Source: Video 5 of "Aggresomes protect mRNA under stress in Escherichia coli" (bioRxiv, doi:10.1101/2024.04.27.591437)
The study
The authors stress E. coli in ways that lower cellular ATP (arsenite, HokB toxin, starvation) and study aggresomes, membraneless protein-rich droplets known from their earlier work, and how these relate to cellular mRNA. They use live imaging, sequencing and polymer modelling.

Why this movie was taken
It belongs to a set of time-resolved structured illumination movies, each following one transcript in live cells under sodium arsenite (2 mM in the figure legend; a methods section on time-lapse imaging gives 20 mM). By its order in the text, the transcript here should be nuoJ; no label in the frames confirms this. The mRNA carries an 8-Pepper aptamer tag lit by the dye HBC530 (cyan). HslU-mCherry, a protein used as the aggresome marker, is magenta; overlap of the two looks white. The yellow dashed line is the cell outline. One panel, one cell, 7 frames. No clock or scale bar is visible in the frames supplied, and the frame interval is not stated for this file.

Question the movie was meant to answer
How are this transcript and HslU distributed in the cell during arsenite treatment, and does either distribution change with time?

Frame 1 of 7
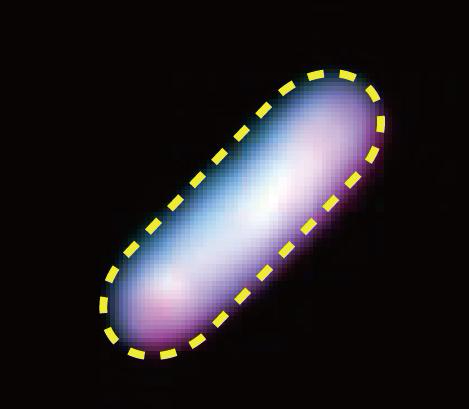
This is a single live E. coli cell in which one transcript, probably nuoJ (a membrane subunit of respiratory complex I), carries Pepper aptamers that make HBC530 fluoresce. HslU-mCherry reports the ATP-driven unfoldase of the HslUV protease, used here as the aggresome marker. In a well-energised cell, mRNAs are made, translated and degraded within minutes, and soluble proteins diffuse through the cytoplasm. Arsenite binds vicinal thiols, including the lipoamide of pyruvate dehydrogenase, so it starves respiration and lowers ATP. In the authors' earlier work, ATP depletion let proteins condense into aggresomes. The movie asks whether HslU does so here, and whether this transcript joins it, stays out or remains dispersed.

At this point neither molecule has formed a distinct droplet. The transcript signal spreads along the cytoplasm, strongest around mid-cell and weaker toward the poles. HslU also runs the cell's length, with a mild, soft-edged enrichment near one pole that could be an early cluster or just uneven diffuse protein. The strong mid-cell overlap therefore probably means two dispersed pools sharing one cytoplasm, not co-condensation. HslU leans toward one long side and the transcript toward the other, more likely channel misregistration than real segregation. The time since arsenite addition is not shown.

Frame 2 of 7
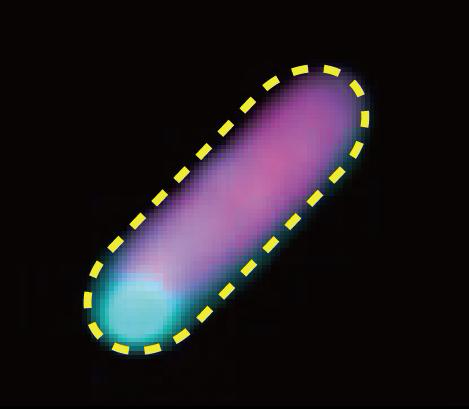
The transcript has begun to gather at one pole, while HslU remains spread through the cytoplasm. The Pepper signal at mid-cell has dropped to about half its earlier level and now peaks in a rounded polar patch, the kind of change expected if mRNAs condense together. Much transcript is still dispersed: a haze runs the length of the cell, fading gradually with distance from the patch. HslU is nearly absent where the patch is brightest, although it fills the rest of the cell body, so the mRNA appears to have clustered before, or without, HslU building up, and may even exclude it. The patch is at the top of the display range, which could mask a little HslU. The mild HslU enrichment seen earlier at this pole has not grown into a focus.

Falling ATP probably slows translation and RNA remodelling, leaving transcripts freer to associate, and the nucleoid tends to push large assemblies to the poles. Loss of dispersed mRNA by decay could also sharpen the contrast, and per-frame display scaling might exaggerate it. The sideways offset between channels has reversed, so fixed misregistration no longer explains it; cell movement between exposures is likelier.

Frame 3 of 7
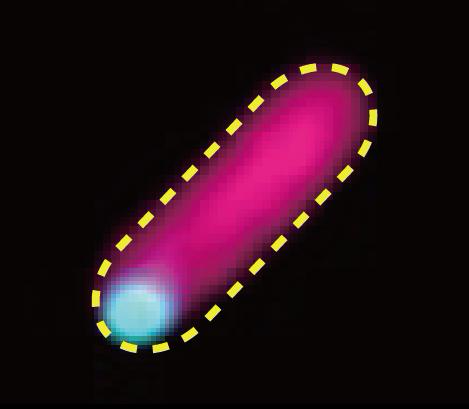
The transcript has now almost emptied from the cytoplasm and stays in a single body at the same pole, so the clustering is persisting rather than passing. The Pepper haze that still ran along the cell body and flank is gone, and the brightest part of the polar body covers about a third less area. Remaining dispersed mRNAs may have joined the cluster, as when a condensed phase draws down its dilute pool, but the cluster does not visibly grow as the haze disappears, so the frames do not show that transfer. A body already at the top of the display range could have gained mRNA unseen. Decay of free transcripts while clustered ones survive, with little new synthesis, fits equally well, and a changed display threshold could hide a faint pool.

HslU has not followed. It still fills the cell body diffusely, strongest from mid-cell toward the opposite pole, with no focus. Its apparent brightening is probably mostly the lost Pepper overlap or rescaling, not new protein. The pale overlap along the inner edge of the mRNA body suggests some HslU reaches it, but blur between adjacent signals could do the same. So far, mRNA clustering precedes any clear HslU accumulation.

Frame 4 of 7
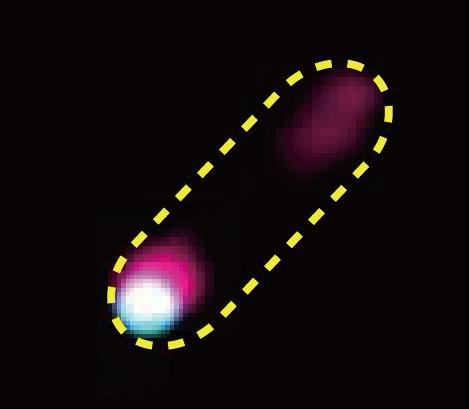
HslU has now condensed, and most of its visible signal sits at the pole where the transcript had already clustered. In one interval HslU-mCherry has gone from filling the cell body to a bright polar focus, with a weaker, diffuse patch near the opposite pole and almost nothing at mid-cell. This abrupt step resembles a protein crossing its condensation threshold as ATP falls, with the nucleoid probably keeping large assemblies out of the cell centre. Rescaling to the bright focus may hide a remaining dilute pool.

The two bodies overlap strongly but not completely: HslU extends further toward mid-cell, and the polar edge of the mRNA body has little HslU. They may be adjoining or partly mixed, though channel offset could produce the same pattern. The order, mRNA first and HslU second, fits an mRNA cluster that seeds or recruits aggresome protein. The faint HslU at the mRNA-free pole, however, suggests polar exclusion also acts independently. The overlap at the cluster's inner edge in the last frame may have been early contact.

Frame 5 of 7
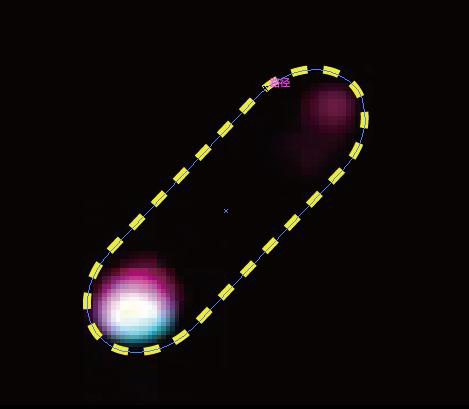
HslU and the transcript now form a single rounded assembly at the pole, where one interval ago HslU bulged as a separate lobe toward mid-cell. That lobe has drawn in or faded: the HslU body covers about a quarter less area, while the transcript body keeps its size and spans slightly more of the assembly's width. The outline of the two together has become nearly circular, as expected if surface tension rounds up a liquid-like droplet. Mixing is not shown, because the area the two share is unchanged and only makes up a larger fraction of a smaller body. HslU still dominates the inward side and the transcript the side nearest the pole, unless the channels remain offset.

At the opposite pole, the diffuse HslU patch has shrunk to a small, dim focus with a fainter remnant beside it. The focus is no brighter than the patch was, and more than half the visible HslU there has gone, so the protein has not clearly gathered into it. HslU may have diffused to the larger body, but that body did not grow, and bleaching or rescaling could also explain the loss. The focus carries no visible transcript, so HslU can probably cluster without much of this mRNA, though other RNAs could be present unseen.

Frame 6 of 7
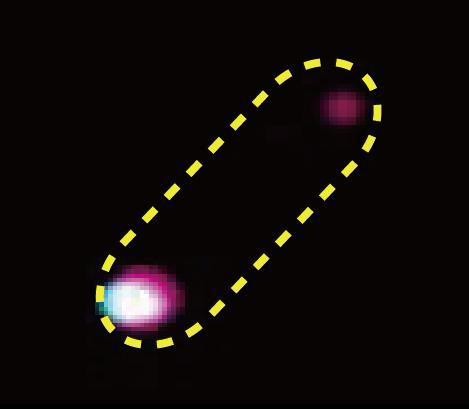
The transcript and HslU remain together in one polar assembly, which is more compact: HslU borders the shared core on several sides, and only a thin edge of transcript lies beyond it. Most of the transcript body now lies under HslU, which could mean a transcript-rich core within a broader HslU phase. Further mixing is not shown, since the shared area has itself shrunk, and blur cannot separate these readings. The assembly covers about a quarter less area but has become oval again, so it is compacting without staying round, which weakens my earlier surface-tension reading. The transcript-rich edge has swung from one flank of the pole to the other. The assembly may have turned, but the displacement between the two signals is no larger than when both were dispersed in the first frame, so movement between exposures is enough to explain it.

At the opposite pole, the HslU remnant has all but vanished and the focus is smaller and only slightly brighter. The remnant may have been absorbed, dispersed or fallen below the display threshold. This focus still lacks visible transcript. The two HslU bodies have not merged, probably because the nucleoid hinders large assemblies from crossing mid-cell.

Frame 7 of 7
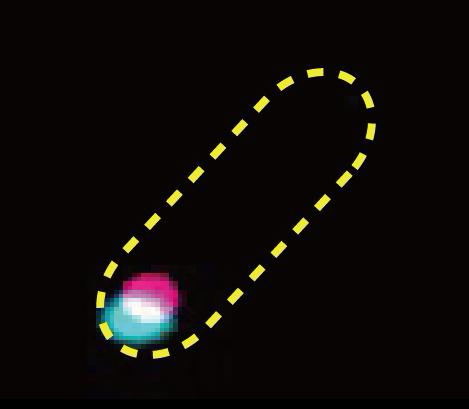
The cell ends with all its visible transcript and HslU in one assembly at a single pole, but the two now overlap much less. HslU forms an inward cap, the transcript fills the side nearest the pole, and they share only a band, about a quarter of their joint area against half in the last frame. This weakens the idea of a transcript core inside an HslU shell. The arrangement is close to the one in which HslU first condensed here, so the two have not progressively merged. Two adjoining, partly miscible phases could look like this as they turn, but so could movement between exposures of the two channels.

The HslU focus at the opposite pole has disappeared. It could have dissolved and fed the larger body, as in droplet ripening, but nothing shows a gain there: the HslU body at the transcript pole has become smaller at every step since it formed and now covers about half its first area. The transcript body has lost little area over the same frames. Compaction of HslU, bleaching of mCherry, focus drift or rescaling therefore explain the loss at least as well. Lacking transcript, that focus may have been less stable, though one cell cannot show this. The sturdier result is the order: transcript clustered first, HslU condensed beside it later, and both stayed.

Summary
Arsenite blocks respiratory metabolism and lowers ATP. In the authors' earlier work, this let proteins condense into aggresomes. The frames carry no clock, so I give times as frame numbers; ATP was not measured. In frame 1 the transcript, probably nuoJ, and HslU both spread through the cytoplasm. In frame 2 the transcript had begun to gather at one pole, with about half its mid-cell signal left, and by frame 3 almost none remained visible elsewhere, while HslU still filled the cell body and was nearly absent from the brightest part of the cluster. In frame 4 HslU appeared condensed, mostly beside and over the transcript cluster, with a weaker patch near the opposite pole. That patch dwindled to a small focus without visible transcript (frames 5–6) and was gone by frame 7. The HslU body beside the transcript shrank at each step, to about half its area between frames 4 and 7, while the transcript body changed less. Their overlap rose modestly, as HslU shrank, and then fell, so the two never clearly mixed. Falling ATP probably drives both steps, and the nucleoid, which excludes large complexes in E. coli [PMC5966378], probably confines the assemblies to the poles. Neither was imaged.

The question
Both distributions change from dispersed to polar. The transcript moves first (frames 1–3), HslU follows (frame 4), and both remain in one polar assembly to the end (frames 4–7). The movie therefore clearly shows redistribution and its order in this cell. It only partly answers whether the transcript enters the aggresome: frames 4–6 show strong overlap, but frame 7 shows two bodies sharing only a band, and blur or movement between channel exposures could distort either picture. The channels were already displaced by about a tenth of a cell width in frame 1, when both signals were dispersed, as much as in frames 5 and 6. Per-frame scaling could hide dilute pools and make the HslU step look more abrupt than it was. One cell, with no untreated control, unconfirmed transcript identity and unknown timing, cannot establish arsenite as the cause or show how general this is.

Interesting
First, the transcript clusters while HslU is still diffuse (frames 2–3). RNA may seed the site where HslU later condenses. Companion Videos 6 and 8 also show polar transcript while HslU still fills the cell body, but Video 7 does not show this order clearly. I am fairly sure of the order here and unsure of the cause. The Pepper array itself might promote clustering; however, Video 9, from the set reported to stay dispersed under arsenite, shows no foci, and with another aptamer in mammalian cells eight copies stayed uniform while longer arrays aggregated [PMC8336797]. Test with untagged mRNA by smFISH, a Pepper-only RNA, and rifampicin before arsenite, scoring HslU timing across many cells.

Second, HslU leaves a small focus at the opposite pole without visible transcript, then loses it (frames 4–7). A focus without RNA may be less stable. Feeding of the larger body is not supported, because that body shrinks over the same frames. My confidence is low, since bleaching, rescaling or focus drift could also remove it. Test with z-stacks, bleaching controls, a general RNA dye and photoconvertible HslU.

Third, transcript and HslU stay partly separate within the assembly, with HslU mostly inward (frames 4, 5 and 7). They may form adjoining phases. My confidence is low: in the last frames of Video 6, HslU is displaced in the same direction at both poles, so it is inward at one and outward at the other, which looks more like a shift between channels. Test with simultaneous two-colour super-resolution, bead registration and FRAP of each component.

